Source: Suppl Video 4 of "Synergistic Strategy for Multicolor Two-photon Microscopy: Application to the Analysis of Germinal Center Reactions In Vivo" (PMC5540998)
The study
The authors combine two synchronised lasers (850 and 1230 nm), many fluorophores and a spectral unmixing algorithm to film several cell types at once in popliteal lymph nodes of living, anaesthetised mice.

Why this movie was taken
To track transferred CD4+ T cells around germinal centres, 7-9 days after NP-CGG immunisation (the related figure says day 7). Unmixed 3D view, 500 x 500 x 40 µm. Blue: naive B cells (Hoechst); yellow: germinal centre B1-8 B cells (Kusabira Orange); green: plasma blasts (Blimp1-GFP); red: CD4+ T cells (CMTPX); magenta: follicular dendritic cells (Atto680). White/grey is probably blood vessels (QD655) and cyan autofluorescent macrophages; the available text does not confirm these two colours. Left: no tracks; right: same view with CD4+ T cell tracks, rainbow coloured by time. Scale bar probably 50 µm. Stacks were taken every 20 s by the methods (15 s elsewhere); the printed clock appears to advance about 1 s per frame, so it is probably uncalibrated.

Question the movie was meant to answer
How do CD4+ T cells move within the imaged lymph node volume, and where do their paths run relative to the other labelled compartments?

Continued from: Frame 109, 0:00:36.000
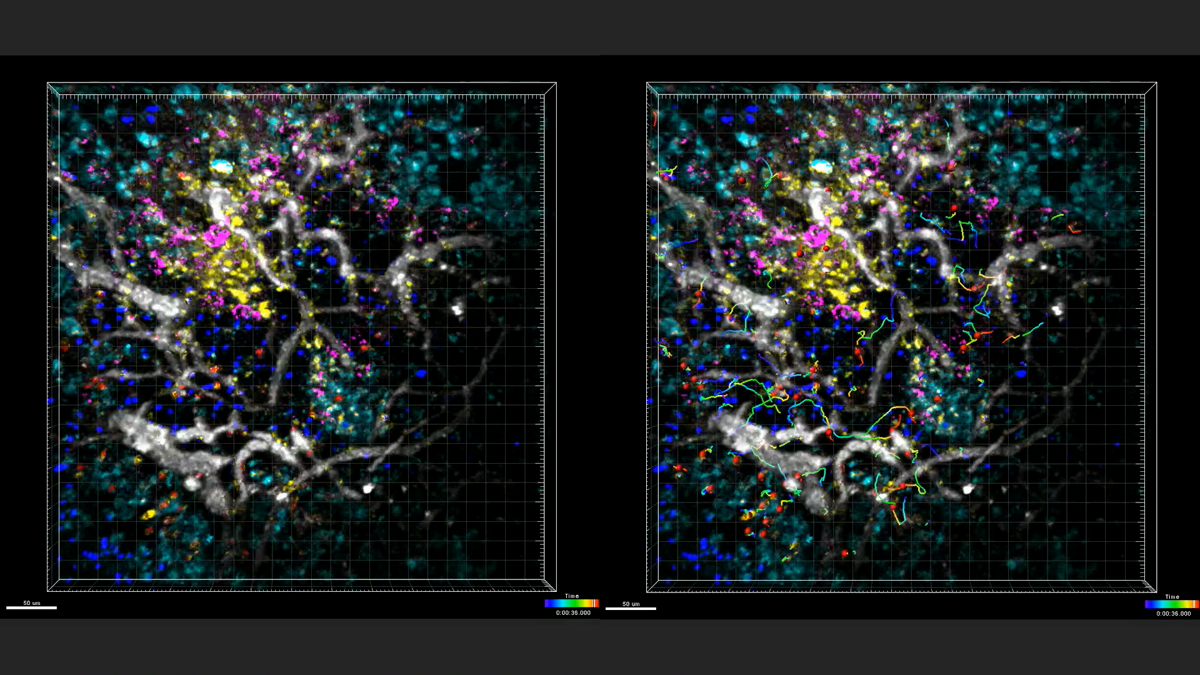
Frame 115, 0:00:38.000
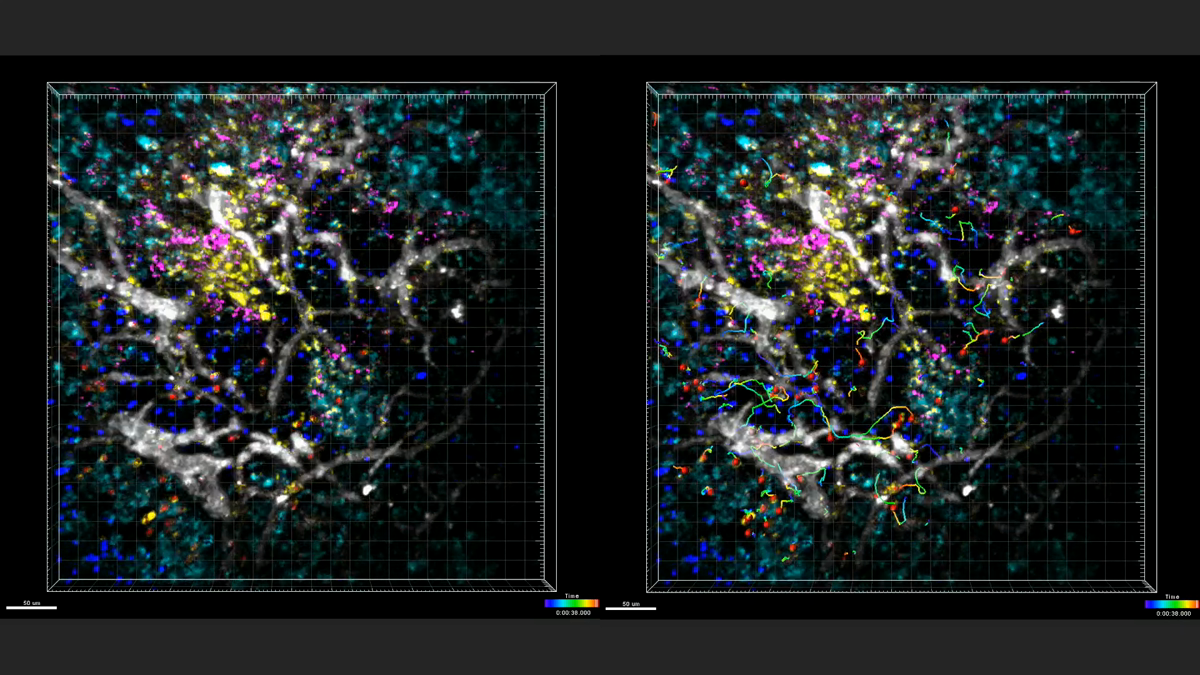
The CD4+ T cells keep regrouping around a germinal centre that now has a T cell closing on its dendritic cell mesh. A CMTPX cell marked just below the main Atto680 patch shifts about 6 µm toward it, although projection could place it above or below the processes. The T cell in the satellite cluster remains where it has been since about 0:05, a stay of about 11 minutes at 20 s per stack, among the longest here. Its surroundings could be holding it, but no partner is resolved.

The small CMTPX group beside the large vessel's branch can be explained by crawling: the long-path cell waits near the end of its route as the slower one approaches from the branch, narrowing the gap between them. These are followed paths, so the cells did not simply come into view together. The former edge cell crawls about 11 µm farther from the germinal centre, and the pair beside the satellite cluster is now about 30 µm apart.

The Kusabira Orange core and its T cell-facing Atto680 rim persist while Atto680 signal elsewhere thins and the arching vessel branch fades. Follicular dendritic cells and vessels would not both remodel so quickly, so another depth shift is likelier.

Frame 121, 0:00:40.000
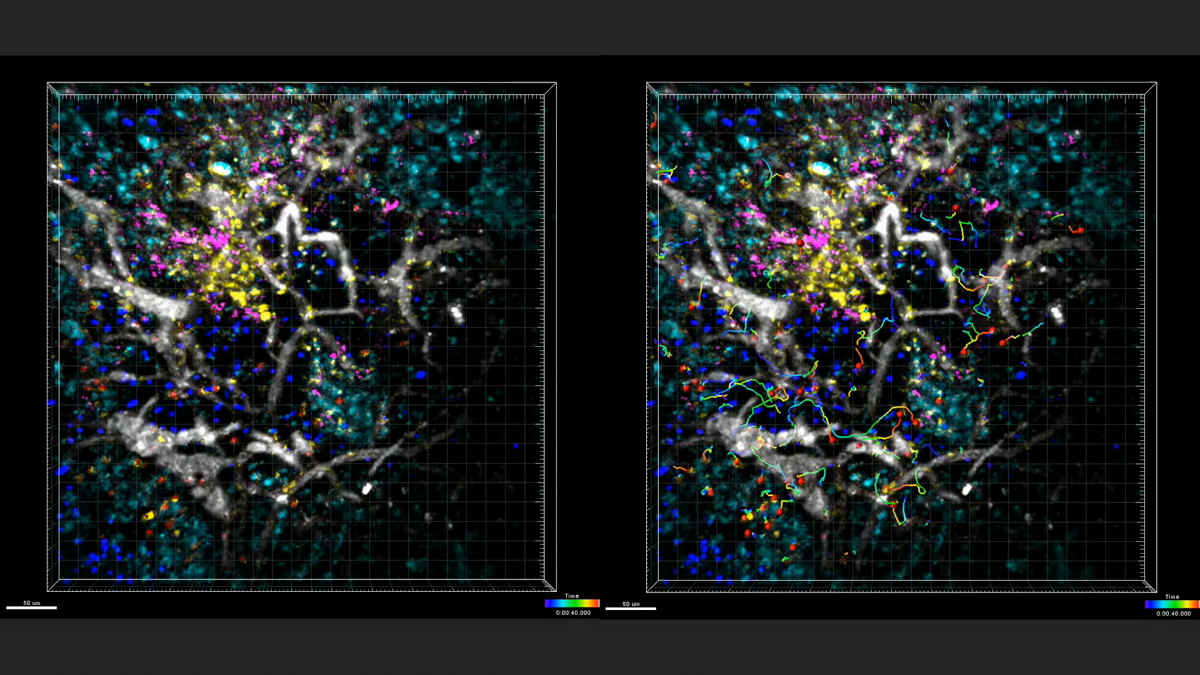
The CD4+ T cells end with their travels readable as histories. Beside the large vessel's branch, two CMTPX cells lie about 16 µm apart at the ends of separate crawled routes. One has moved more than 100 µm net since 0:00, at about 11 µm per minute if stacks are 20 s apart, so crawling rather than a shared newly sampled depth brought it there. The T cell near the late end of the path from the vessel fork is the one that earlier paused at the germinal centre's edge; it now lies about 80 µm from its start and about 50 µm from that edge. It therefore visited the margin and left, without entering the core. By contrast, the T cell below the main Atto680 patch advances a few more micrometres and overlaps the patch's edge, where it might be meeting B cells on the dendritic cell mesh.

The vessel crossing the Kusabira Orange core fades in steps while the hairpin loop brightens and its fine connection to the fork completes, mostly at the end. The B cell core and main Atto680 patch keep their places. This repeats the earlier exchange between the same vessels, as expected if the imaged depth moves back and forth. The follicular scaffold is stable, and T cells rearrange around it and probably within it.

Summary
About a week after immunisation, this lymph node holds a stable germinal centre: a core of Kusabira Orange B cells against the Atto680-marked follicular dendritic cell mesh, with Hoechst-labelled naive B cells mostly outside. In other work, helper T cells select B cells that capture antigen from this mesh. CMTPX-labelled CD4+ T cells occupy mostly the vessel-rich tissue beyond the core, with a few at or within its outline.

From 0:00 to 0:05 on the printed clock, one T cell crawled beside the core's flanking vessel to its T cell-facing edge. It paused there for about three minutes (at 20 s per stack), left at 0:17–0:21 and ended about 50 µm away. Another crawled more than 100 µm net, past the large vessel's branch. Others hardly moved: one at the core's underside throughout, one in the satellite cluster from 0:05. From 0:28, T cell markers also appeared inside the projected core and by the main Atto680 patch.

Vessel segments and Atto680 patches repeatedly brightened and faded while the core held its place, most likely because the sampled depth shifted. The whole tissue also drifted about 7 µm sideways. Blimp1-GFP plasmablasts were never obvious.

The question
Largely answered in projection. CD4+ T cells move heterogeneously: a few crawl at about 10–12 µm per minute over tens of micrometres if stacks are 20 s apart, within the usual lymph node range (PMC4865483), often with pauses, while many stay within the tissue's own drift. Most paths run among naive B cells, fine vessels and the large vessel. One path touched the germinal centre margin and left it (0:05–0:21). A few nearly still cells overlapped the core or Atto680 patch (0:28–0:40), and the unprocessed version of this recording confirms a CMTPX cell in the core's outline from about 0:25. None was seen crossing from outside into the core's centre. Projection through 40 µm prevents proof of contact or true depth, and the uncalibrated clock leaves speeds conditional. Unlabelled resident helpers remain unseen.

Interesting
First, vessels beside the core exchanged brightness: one was bright at 0:21 and 0:38, the hairpin loop at 0:27 and 0:40. The two tended to vary oppositely, and the unprocessed recording shows the same changes, so unmixing did not create them. Shifting depth is likelier, but intermittent perfusion is not excluded (moderate confidence). Registering stacks to fixed stroma and line-scanning blood flow would separate them.

Second, the T cell that visited the germinal centre edge stopped, left, stalled again among naive B cells, then moved on. This could be a helper cell probing successive partners, or ordinary stop-and-go crawling (low confidence). Calcium imaging in T cells with resolved B cell contacts would distinguish them. The main Atto680 patch also enclosed gaps of 4–6 µm, clearest at 0:21; whether they hold cells is a guess, testable by labelling endogenous lymphocytes in cleared tissue.

Third, the satellite cluster combined Atto680 patches, Kusabira Orange signal, probable macrophages and a T cell that stayed from 0:05 to the end. It could be a small follicular outpost, or macrophages that took up label and debris. Its identity is uncertain. CD21/35, CD68 and Bcl6 staining, with an isotype-matched Atto680 control, would distinguish these.

